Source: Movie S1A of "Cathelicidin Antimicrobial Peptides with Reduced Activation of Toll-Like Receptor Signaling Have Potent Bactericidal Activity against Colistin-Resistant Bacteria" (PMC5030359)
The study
The authors compare cathelicidins, short peptides made by mammals, and modified versions of them, for their effects on bacteria, on human cells and on Toll-like receptor signalling. One modified sheep peptide, SMAP-29D, is studied by live imaging of Vibrio bacteria.

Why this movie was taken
It appears to be the untreated control of a time-lapse flow cell series; companion movies add ampicillin or SMAP-29D. Vibrio vulnificus, a curved-rod bacterium, is held in a CellAsic microfluidic chamber at 30°C and perfused with LB medium. Imaging is on an inverted microscope with a 100x phase-contrast objective; the frames print "Magnification: 100 x". The caption, shared by the series, mentions fluorescein-labelled SMAP-29D (green) and DAPI-stained DNA (blue), but the two frames seen are greyscale with neither colour. It is a single panel. The paper does not identify the regularly spaced dark squares or the large block at upper left. No clock or scale bar is visible, and the frame interval is not stated.

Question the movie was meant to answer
How do the bacteria behave over time in this chamber in medium without antibiotic or peptide?

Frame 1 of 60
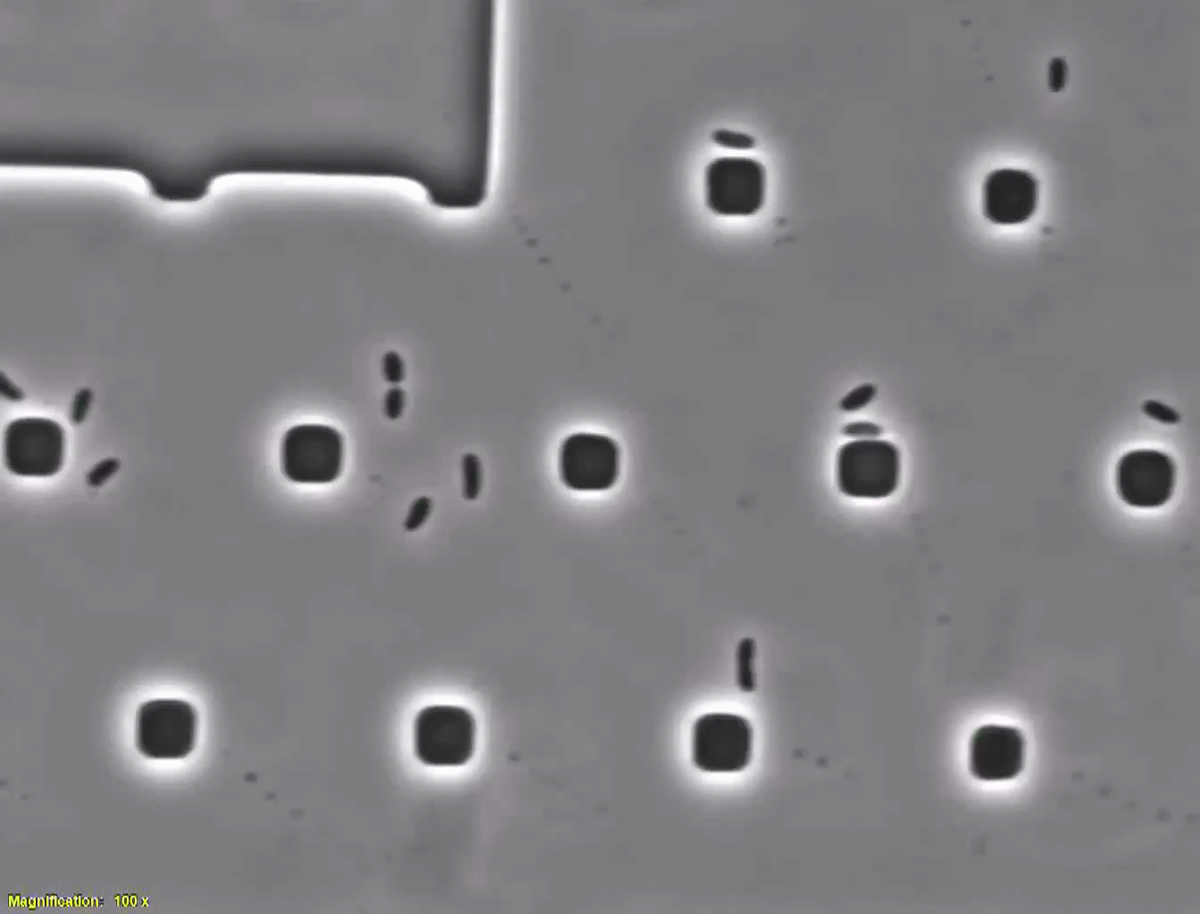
About a dozen *Vibrio vulnificus* cells are scattered through the chamber, a sparse founding population supplied with LB at 30°C. Each is a Gram-negative rod whose protein- and ribosome-rich cytoplasm makes it dark in phase contrast. In other work, such rods elongate by inserting new peptidoglycan into the side wall, then divide when an FtsZ ring directs inward growth of the envelope at midcell. The species also swims with a polar flagellum, but one frame cannot show whether these cells are motile. The shallow chamber probably holds them near one focal plane, and the regular squares are probably posts supporting its ceiling.

The cells appear intact and already at different stages of the cycle. Most are short single rods; two lie end to end as a pair that is finishing division or has just divided, and a longer rod above one post narrows near its middle, suggesting septation. The paler cell against another post may be less dense, but the post's halo could also lighten it.

Without drug or peptide, the movie tests whether these founders grow, divide and stay put. That baseline is needed to judge ampicillin, which blocks wall cross-linking, and SMAP-29D, whose parent peptide family typically disrupts membranes.

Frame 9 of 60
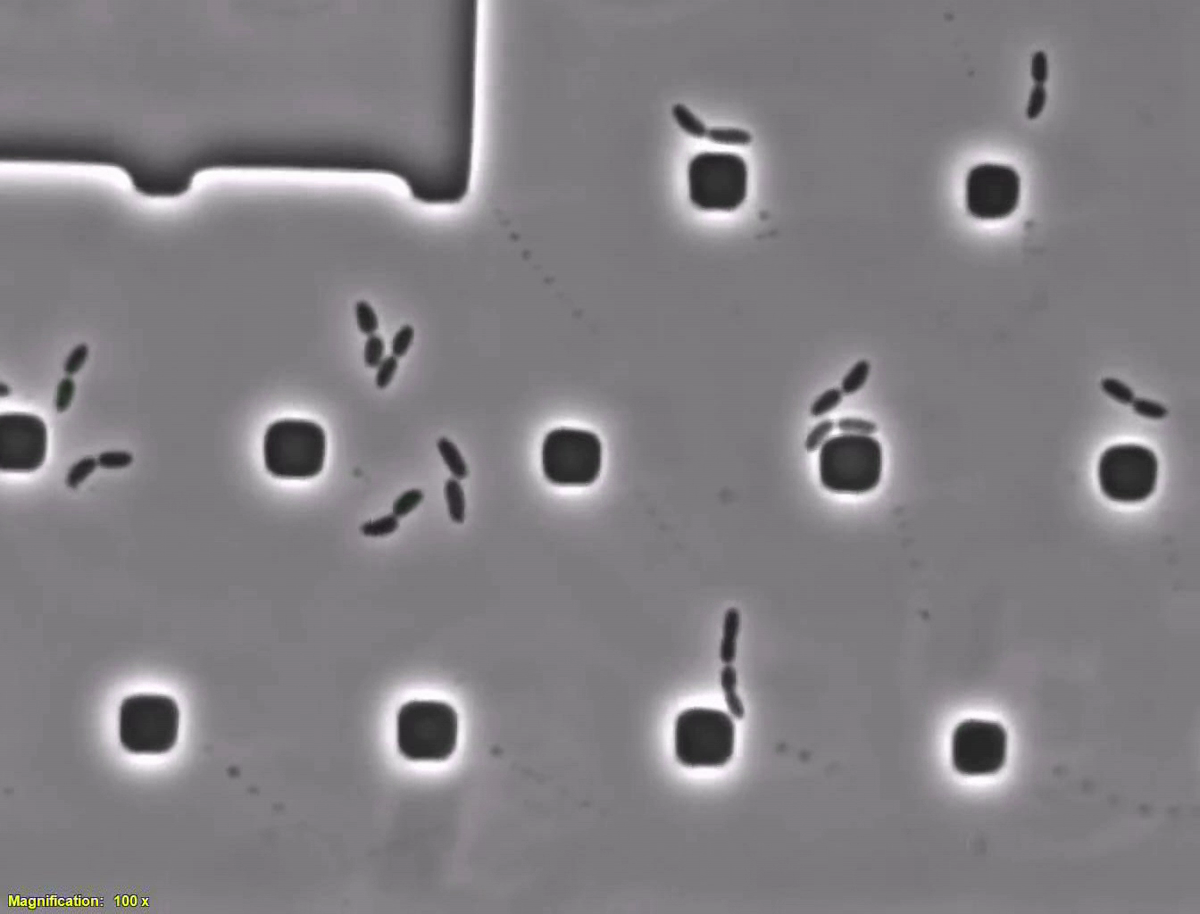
The founders have completed roughly one round of division, so the untreated population has about doubled, to some two dozen cells counting joined pairs as two. The long rod I thought was septating split early, and its two daughters have since elongated and are narrowing again near their middles. Most other founders lengthened first and constricted later; the end-to-end pair has become a group of four. This spread of timing fits an unsynchronised culture, with LB supporting continuous wall synthesis and septation.

Many sisters still touch at their new poles but meet at an angle. Probably the last envelope connection acts as a hinge while elongation pushes the cells apart, although curved rods and nearby posts could also steer them. Families remain beside their founding sites, so no swimming is evident; confinement probably holds them.

The pale cell against its post also divided. It was therefore viable, making the post's halo the likelier explanation for its paleness.

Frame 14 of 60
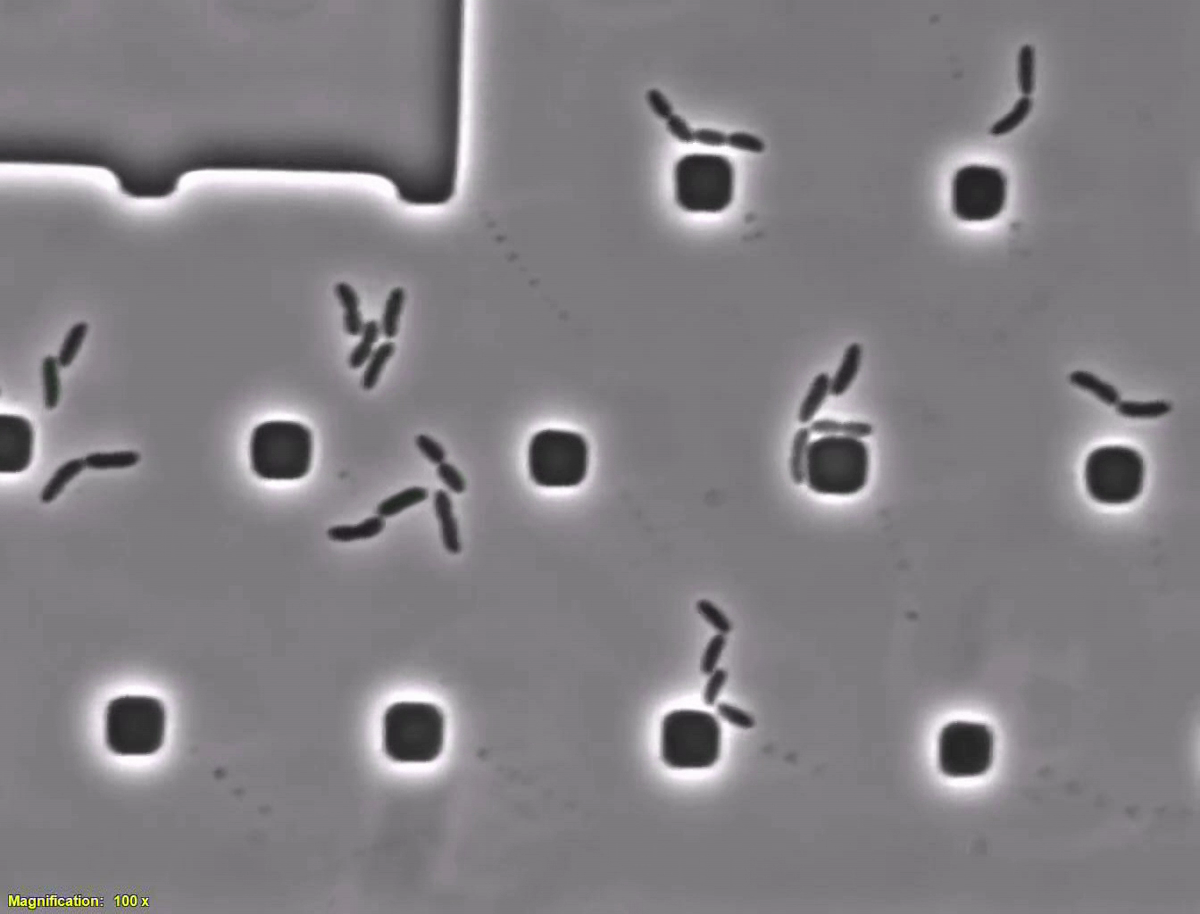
The population has entered its second round of division, led by the family of the early-splitting long founder. Both of its daughters finished septating almost at once, giving four short cells, and the straight chain then kinked at the joints into a zigzag. The bends appear after septation and at the new poles, which supports the hinge idea: growing cells push on one another and probably buckle where the envelope link is weakest.

The two cells above the uppermost middle post lengthened, constricted and became four, one slightly before the other. In the central pair, one sister has split while the other is longer and still undivided, so even sisters are drifting out of step, probably through small differences in birth size or growth rate. Other families have mainly elongated, bringing the field to about 30 cells.

The pale cells at the post are also growing; one is narrowing at midcell, further evidence that they are healthy. No cell has visibly lysed or swum away.

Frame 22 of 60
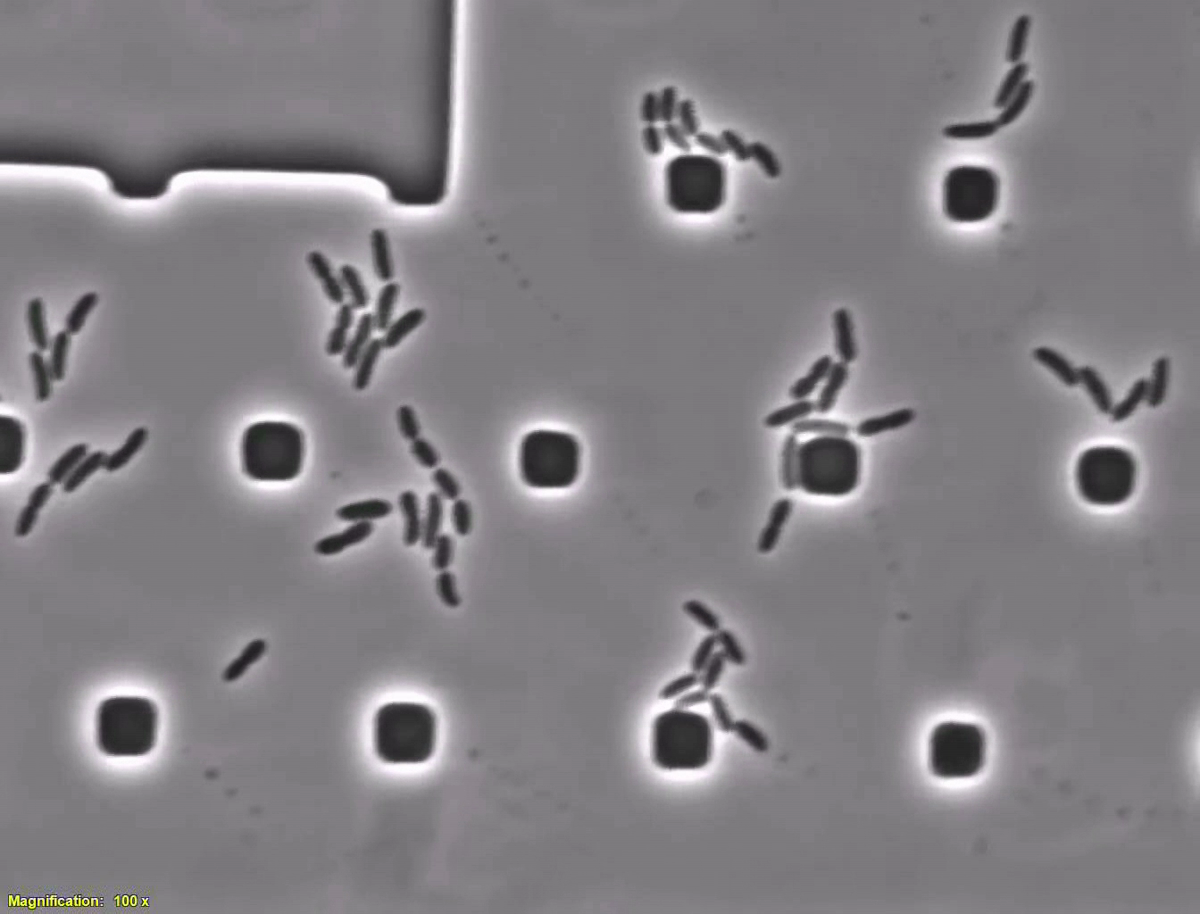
The untreated cells are still growing exponentially: nearly every family has divided since the last note, bringing the field to roughly 60 cells. That is about one doubling per ten frames, with no visible slowing, so LB probably remains plentiful.

As they lengthen, sisters no longer just kink at their joints but fold and slide alongside each other. The family above the uppermost middle post has gone from a chain of four to about eight, several standing in parallel. Weakened pole links and mutual pushing probably drive this, turning chains into small microcolonies.

Both pale cells at the post divided, and the daughters pushed beyond its edge look as dark as other cells, strongly supporting the halo explanation.

The central family sheds its first daughter. The outermost cell of its chain swings away from its sister's pole at frame 20, and one frame later it lies alone about two and a half cell lengths away, toward the lower-left post, while the chain is one cell shorter. Its strained pole link probably parted. Confinement is therefore less complete than I suggested, though the movie cannot show whether flow or brief swimming carried the cell. I see no lysis.

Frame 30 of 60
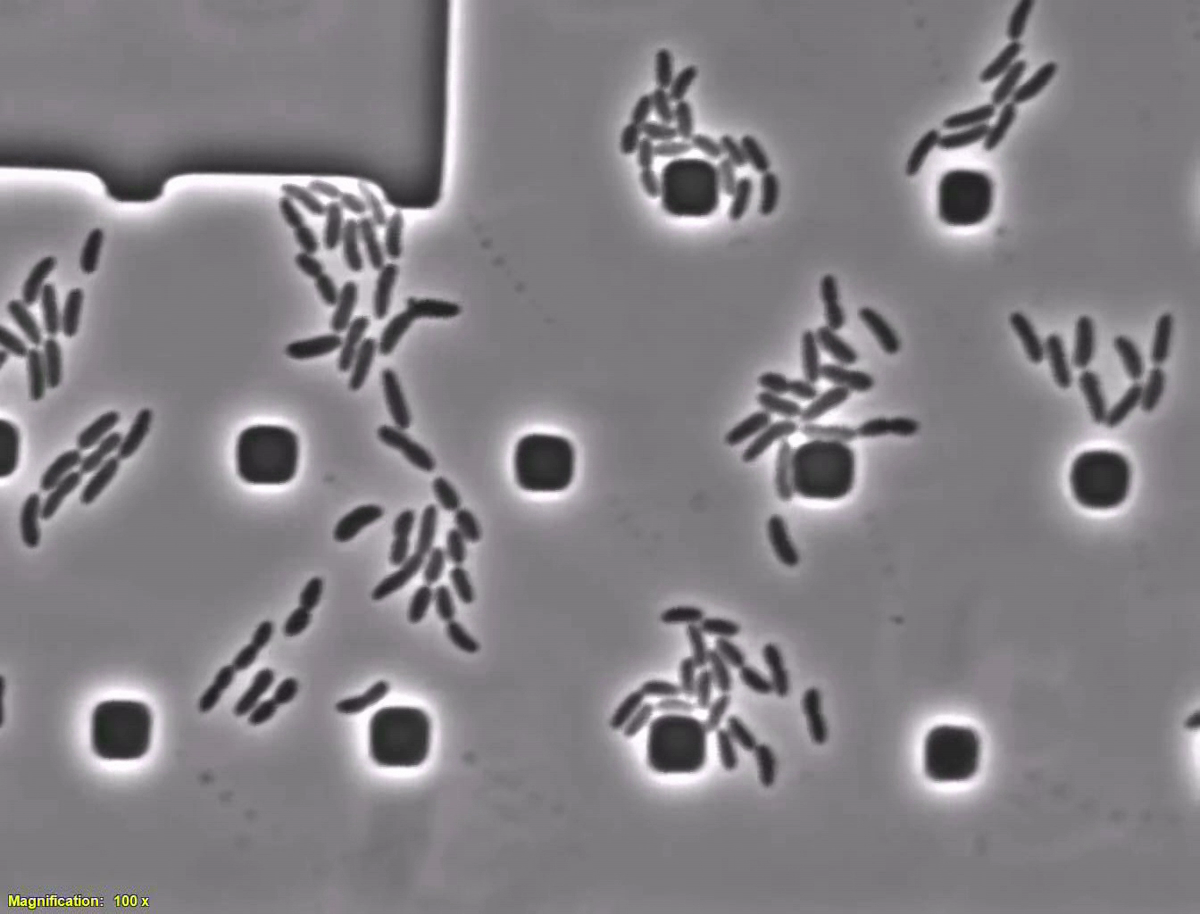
The population doubles again in about eight frames, to roughly 130 cells, so growth shows no slowing and LB probably still meets demand. Families are now shedding cells as well as growing. The cells that leave the central family come mainly from its free outer ends: newly divided daughters come loose and settle one to a few cell lengths away, mostly toward the lower row of posts, where they gather beside the daughter shed earlier. A cell below the pale cells' post also disappears as one appears nearer the colony below. This shared direction fits a weak flow carrying cells whose pole links have parted. One rod at the pale cells' family appears to move the other way, however, so growth pushing or brief swimming may contribute. Released cells keep cycling: the first one constricts and, with the newcomers, forms a loose group.

One central cell falls behind in division. It grows to about twice its neighbours' length while the cells around it split, so its wall synthesis continues although septation is delayed.

The family below the block has grown to its wall, where cells turn partly along the edge. They look pale there, probably from the wall's halo. Other families pack around posts. No lysis is visible.

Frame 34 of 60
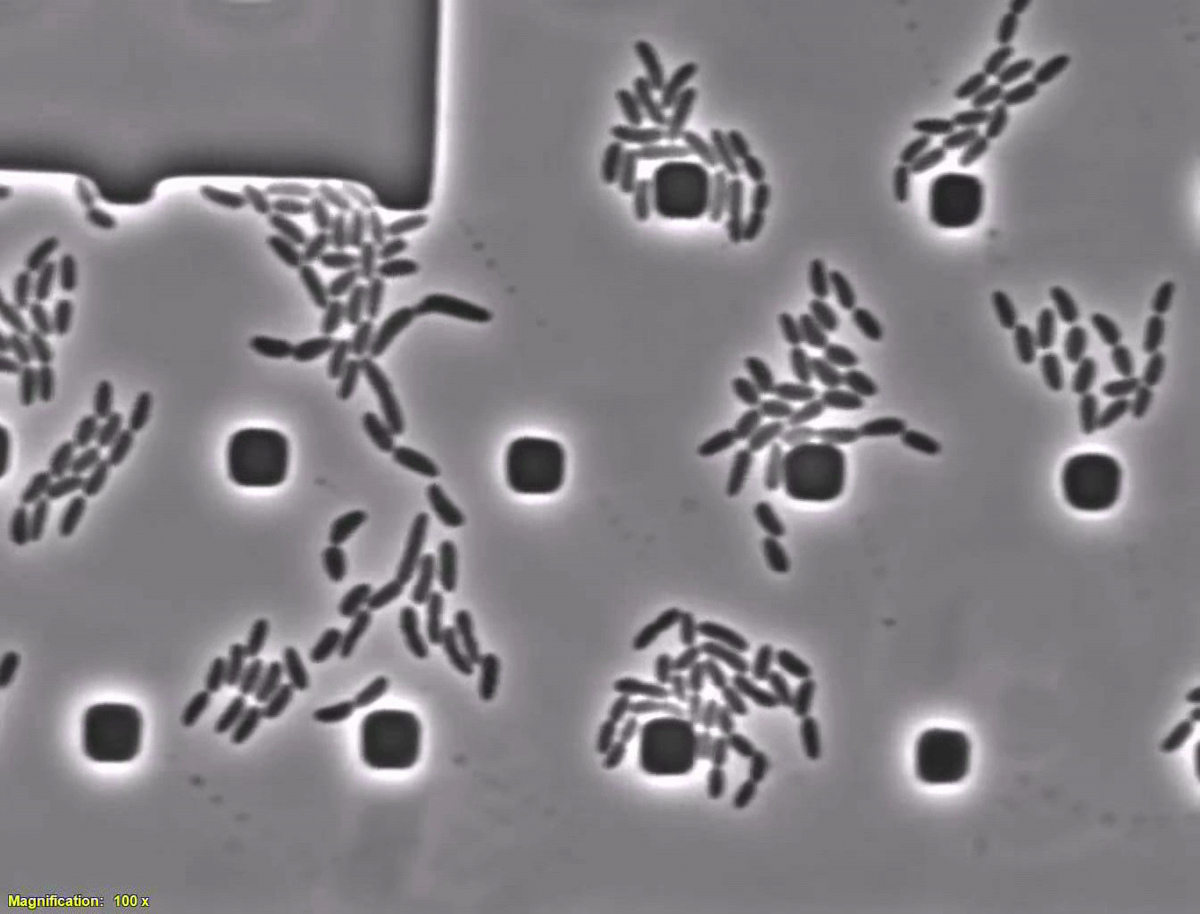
The untreated population keeps growing without visible slowing, adding roughly two-fifths in four frames. Closely related cells still divide nearly together: the raft beside the leftmost post and the fan above the right-hand post both turn from long rods into almost twice as many short daughters. Division timing is loosening elsewhere, since the bent rod jutting from the block's family lengthens to nearly twice its neighbours without splitting. Septation there is probably delayed; its wall synthesis continues. The overlong central cell does divide now, but unequally: it releases an ordinary-length cell from its outer end and stays long itself.

A dark rod near the left-edge family vanishes in one frame as a similar rod appears about one cell length away, at the block's edge, while a constricting pair shed by the central family joins the loose group between the lower posts. If the two dark rods are the same cell, it moved away from the lower posts, against most other shed cells. A uniform flow alone would not explain that; brief swimming or local pushing could. The rod at the block then divides, so relocation did not stop its cycle.

The block's family, meeting the wall, turns along it and spreads sideways, probably driven by growth pressure. I see no lysis.

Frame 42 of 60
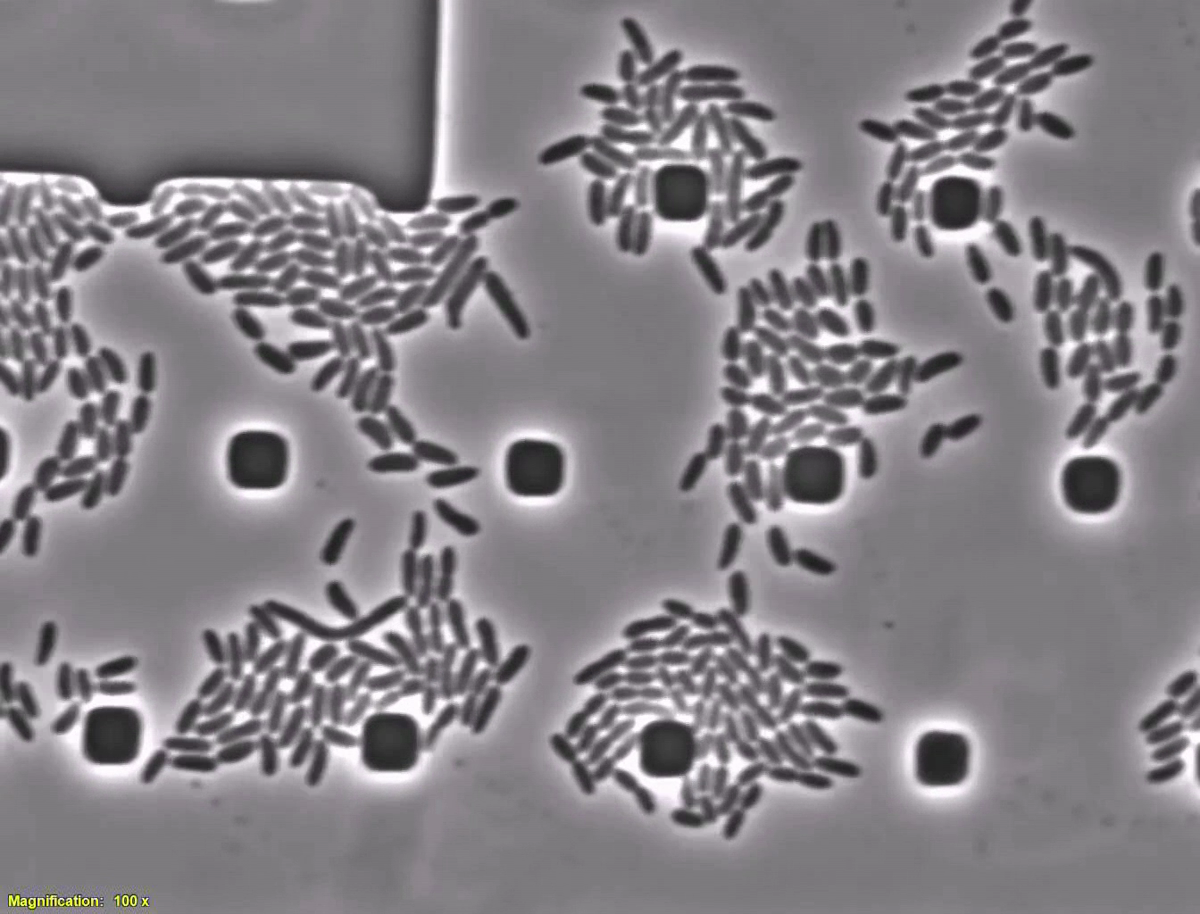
The untreated population has roughly doubled again in eight frames, so nutrients are probably still not limiting. Its microcolonies now fill in as crowded sheets: the two groups between the lower-left posts merge, and the left-edge families join along the block.

The central family's slow-dividing line becomes a true filament. It loses one cell at an end by frame 36, then the rest keeps elongating without a visible septum to about four neighbour lengths. Its side-wall synthesis continues while division fails or is delayed, possibly through a spontaneous SOS response. The filament bows, probably because growing neighbours push on it. The shape is unlike the drug effect in the companion ampicillin movie, where cells balloon from the side wall into spheres, as *V. cholerae* does when wall synthesis is blocked [PMC4401780]. The bent rod beside the block's family, by contrast, divides near its middle by frame 38.

Dispersal continues. A rod leaves the left-edge family and reaches the empty lower-left post, another joins it, and they become a small cluster. A lone curved rod lengthens, constricts and splits, and one daughter settles beside the filament. The crowded cells' paleness probably reflects overlapping phase halos, since they keep dividing. No lysis is evident.

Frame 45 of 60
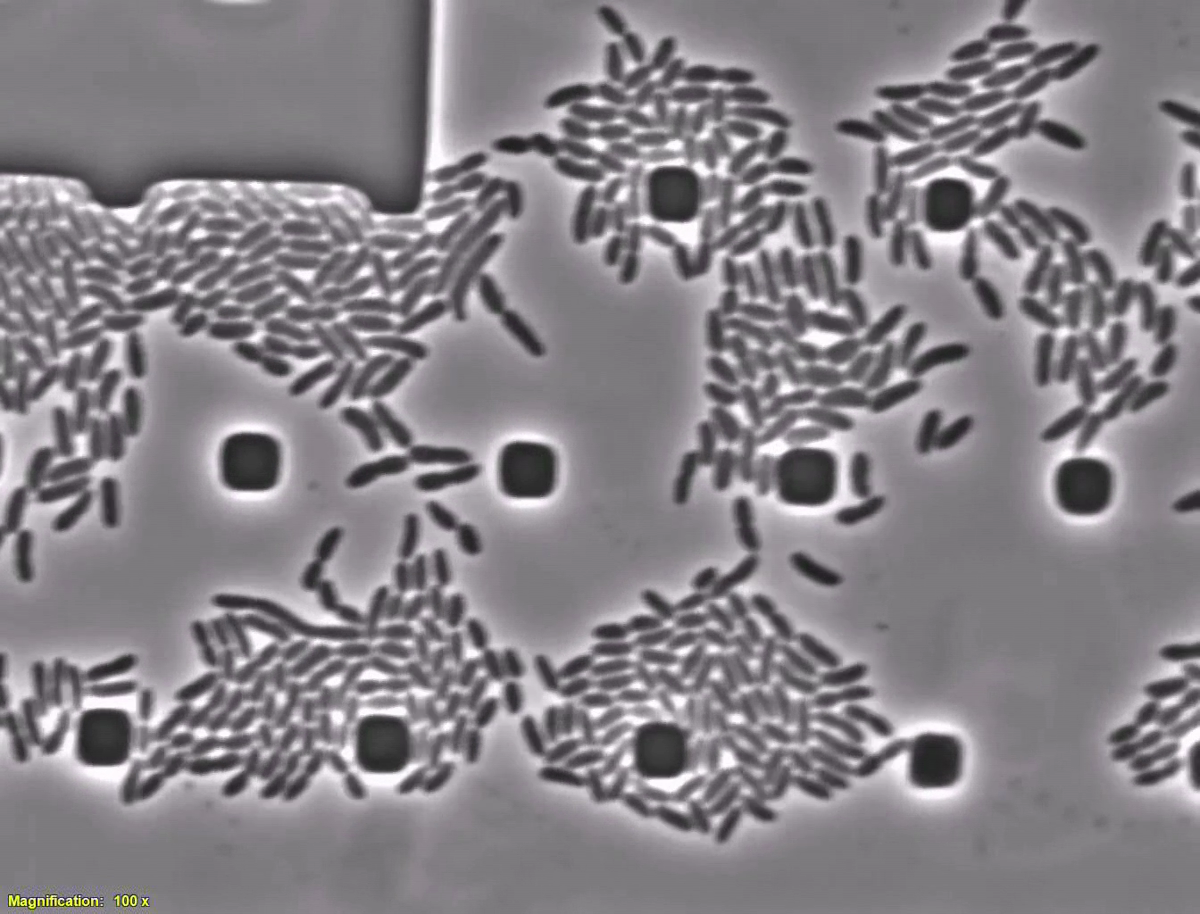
The long filament has not lost the ability to divide. At frame 43 it pinches off one ordinary-length cell at its end nearest the central family's upright rods, while about three neighbour lengths stay undivided. This unequal cut repeats what its overlong ancestor did, so the line seems to divide late and near its ends rather than not at all. In other rod-shaped bacteria, recovering filaments often divide near a pole, where the FtsZ ring can form clear of the nucleoids; whether that happens here is a guess. Beside the block's family, the outer daughter of the bent rod has again grown long and now splits, and the curved rod above the filament constricts and divides.

Ordinary growth continues with no visible slowing, and the spreading microcolonies now meet. The family around the pale cells' post reaches the colony above it, the two large lower colonies touch through a few cells, and a thin chain links the block's family to its neighbour. A rod at the lower colony's edge reaches an empty post while still touching its neighbours, so pushing by growth probably carried it there. I see no lysis.

